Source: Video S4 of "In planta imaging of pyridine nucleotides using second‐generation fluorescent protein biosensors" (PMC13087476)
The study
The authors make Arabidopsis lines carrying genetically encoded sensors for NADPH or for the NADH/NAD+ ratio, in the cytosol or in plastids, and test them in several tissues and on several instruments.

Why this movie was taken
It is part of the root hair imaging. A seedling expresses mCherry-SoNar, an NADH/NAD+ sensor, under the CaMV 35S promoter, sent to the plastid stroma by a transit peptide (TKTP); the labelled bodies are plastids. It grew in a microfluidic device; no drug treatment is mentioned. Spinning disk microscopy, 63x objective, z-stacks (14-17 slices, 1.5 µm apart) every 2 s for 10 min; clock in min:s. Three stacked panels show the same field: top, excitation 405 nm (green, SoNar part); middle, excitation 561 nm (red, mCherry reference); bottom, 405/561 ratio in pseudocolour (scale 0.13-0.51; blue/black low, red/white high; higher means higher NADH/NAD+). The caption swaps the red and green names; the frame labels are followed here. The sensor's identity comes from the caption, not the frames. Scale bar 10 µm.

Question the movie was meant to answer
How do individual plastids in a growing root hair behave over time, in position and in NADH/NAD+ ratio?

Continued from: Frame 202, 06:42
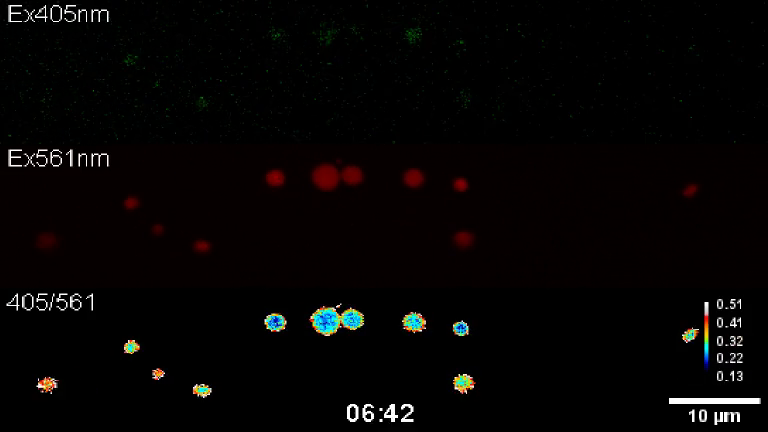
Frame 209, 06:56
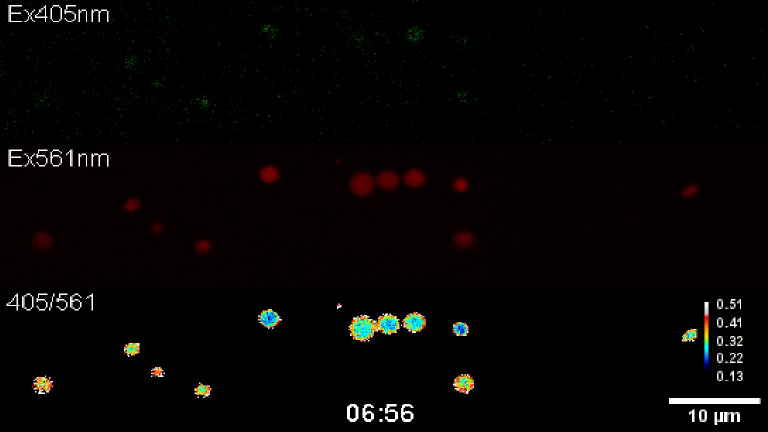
The root hair keeps returning the two newcomers toward the end from which they entered, now with the smaller one leading. Both cover about 4 µm in 14 s, speeding up from roughly 0.2 to 0.4 µm/s while keeping a centre spacing of about 2.8–2.9 µm. Their adhesion therefore still looks intact, and more myosin is probably engaging an actin track. The smaller one nearly touches a parked plastid by 06:56, yet that plastid has not shifted, so any flow around the pair is very local. The bright plastid creeps about 0.6 µm the opposite way, again suggesting separate or oppositely oriented tracks. The tiny body stays behind as the pair leaves, strengthening the case for independent anchorage.

The larger newcomer's ratio rises toward 0.3, first along its trailing side, while its mCherry dims. Exposure lag and a change of depth could produce this, so it is not secure evidence of stromal NADH build-up. The bright plastid stays near 0.2.

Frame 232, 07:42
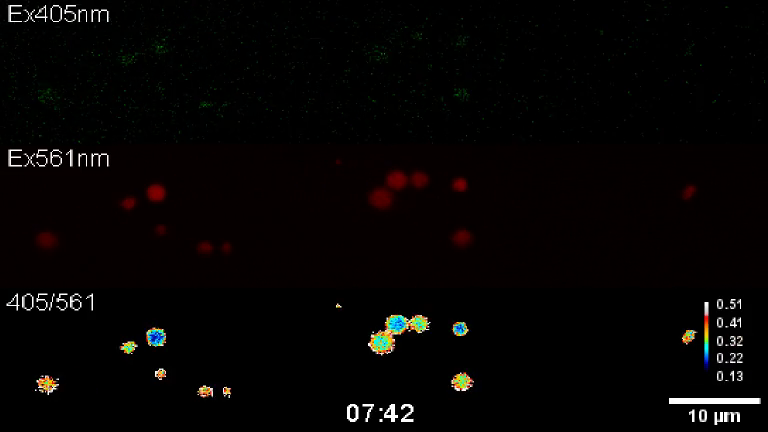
The root hair turns the bright plastid's creep into a sustained run while the newcomers park. The bright plastid hardly moves until 07:04, then speeds up steadily from about 0.1 to 0.55 µm/s, covering some 12 µm. It probably engages more myosin, or better-aligned actin, as it goes; plastids ahead shift little, so bulk flow is unlikely.

The newcomers slow after about 1 µm and rest against the parked plastid, which shifts slightly. After 07:34 the larger swings aside about 1.5 µm. The other two exchange relative brightness, so they swapped places or changed depth.

A faint plastid, perhaps the earlier pair compacted, elongates by 07:12, shows two lobes at 07:20, and is two bodies 2.3 µm apart by 07:42. Overlapping plastids separating is likelier than division in half a minute, though late scission or a thin bridge remains possible.

The larger newcomer's ratio flickers up whenever its mCherry dims, even at rest, so its earlier rise was probably a weak-signal effect. The bright plastid stays near 0.2, showing no clear stromal NADH/NAD+ change with its run.

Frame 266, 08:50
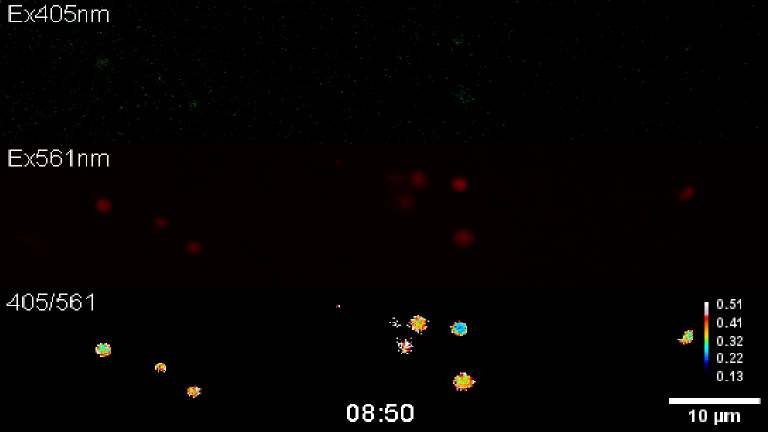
The root hair keeps the bright plastid running, but in bursts separated by pauses. It covers about 5 µm in 12 s (0.4 µm/s), then almost stalls for some 8 s, until 08:00, beside the small plastid it has just passed. It next covers about 4.6 µm in 8 s, reaching roughly 0.8 µm/s, pauses again until 08:14 and moves on. The small plastid follows about 3 µm in the same direction, then stops by 08:16. Transient contact or local drag from myosin-driven flow would explain this; their widening gap argues against a lasting tether.

The bright plastid slows again near where the faint largest plastid lay, and almost disappears by 08:50. The largest had itself faded out between about 08:00 and 08:20, so plastids probably change depth here. The bright plastid's ratio rises only as its mCherry dims, so NADH build-up is not shown.

The larger newcomer vanishes by 07:54; a plastid, probably the same one, reappears near its partners by 08:38, then fades with one of them. The remaining partner's higher ratio appears only at the end, as its mCherry dips, so it is not secure. The faint pair separates further and one member disappears, leaving no visible bridge.

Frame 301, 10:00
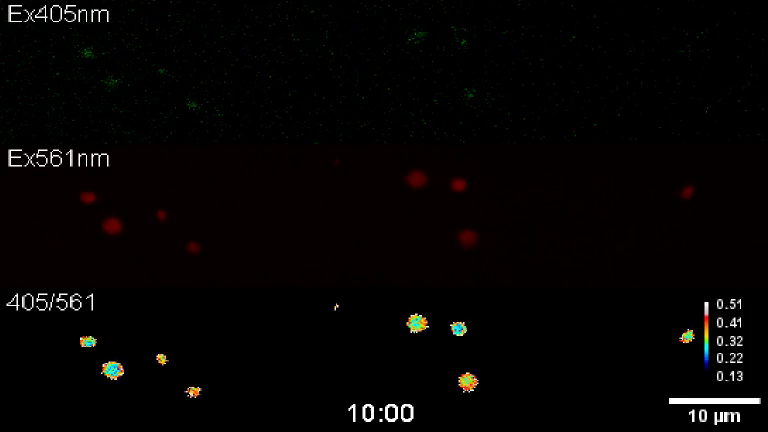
The root hair sends two plastids, probably the earlier newcomers, back out the way they came. The larger reappears from depth beside the parked cluster by 09:10. A smaller, fainter one trails it by about 3 µm, matching the newcomers' old spacing. They do not simply accelerate: the larger rises from about 0.4 to over 2 µm/s by 09:26, slows to about 0.9 µm/s as it nears the slender plastid, then bursts away at about 3 µm/s after 09:36 and is gone by 09:44. Traffic entering by this route was also slow beside the slender plastid and fast on leaving it, so drag there is probably local. The slender plastid and the cluster stay put, so one route probably carries myosin-driven traffic both ways, over oppositely oriented actin.

At the opposite end, a plastid brightens where the bright one faded, then returns about 7 µm, slowing from about 0.5 to 0.16 µm/s. Its 1.7 µm diameter fits the bright plastid, reversed, rather than the largest one. Its neighbour moves nearly 2 µm the other way.

The returning plastid's ratio falls to about 0.25 as its mCherry strengthens, and the parked partner's falls likewise. Across the hair, plastids of equal mCherry brightness read about the same now as at the start. Transport has brought no clear stromal NADH/NAD+ change, but a ratio that follows mCherry so closely could not reveal a modest one.

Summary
The root hair moves its plastids one by one or in small groups, probably with myosin XI on actin (neither is labelled), while others stay nearly in place. A few plastids make short trips by 01:16. Two cross about 30 µm at roughly 1 µm/s by 01:58, then park by 02:38. From 04:14 two more enter, peak near 3 µm/s by 04:34, and pass through a parked cluster by 04:50, dragging only close neighbours. They reverse by 05:22 and swap places by 05:40. The bright plastid from the cluster, which is the larger of the first pair, meets them by 06:18 and separates by 06:34, then makes its own run to the far end. Probably the same two newcomers leave along their entry route by 09:44, again bursting to about 3 µm/s beyond the slender plastid. Several plastids fade and reappear, so their identities after about 07:50 are less certain.

The SoNar/mCherry ratio is mostly about 0.2–0.35, but it is set almost entirely by mCherry brightness: bright plastids read near 0.16–0.2 and faint ones above 0.3, at every stage. It therefore does not show whether the stromal NAD pool is oxidised, and it shows no secure change with transport, contact or parking.

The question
The movie answers the question partly. Position is clear: 04:14 and 04:44 show newcomers entering and passing parked plastids, and 06:18 shows a contact that later ends. Plastids alternate between rest, fast runs and reversals. Redox is largely unanswered. Brightness in mCherry accounts for about 95% of the variation in ratio between plastids and over time, as expected when a weak 405 signal and its offset are divided by mCherry. The bright plastid stays near 0.2 at 04:44 and 06:18, but its mCherry is also steady, so "no clear change" is not proof of constancy; fast movers also misalign between exposures. No hair tip is visible, so growth is untested.

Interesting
1. Some plastids barely move for ten minutes, including the lower one past the cluster and the tiny body near the upper edge, which stay within about 1 µm. The cell may anchor them to cortical actin or the endoplasmic reticulum, which makes contacts with the plastid envelope in other plant cells (PMC10726010), or they may lie in quiet cytoplasm. Stationarity is clear; anchorage is moderately likely. Imaging actin and ER markers, then applying latrunculin, would test it.

2. The newcomers stay associated through reversal and turning, with flexible spacing, and probably leave together. This could reflect adhesion, a thin bridge or a shared strand. I am fairly sure of the association until about 07:40, but not of its cause. An envelope marker and photoactivating stromal GFP in one partner would separate physical links and stromal exchange from shared flow.

3. Several resting plastids drift towards higher ratios by 10:00 as their mCherry falls by about a quarter to 40%. At matched mCherry brightness the ratio hardly changes, and a companion root hair carrying the NADPH sensor iNAP4 shows the same dependence and drift. Bleaching with a 405 offset is therefore much likelier than stromal NADH build-up. Background subtraction, lower light doses, an NADH-insensitive control sensor and in situ calibration would show what real redox signal remains.

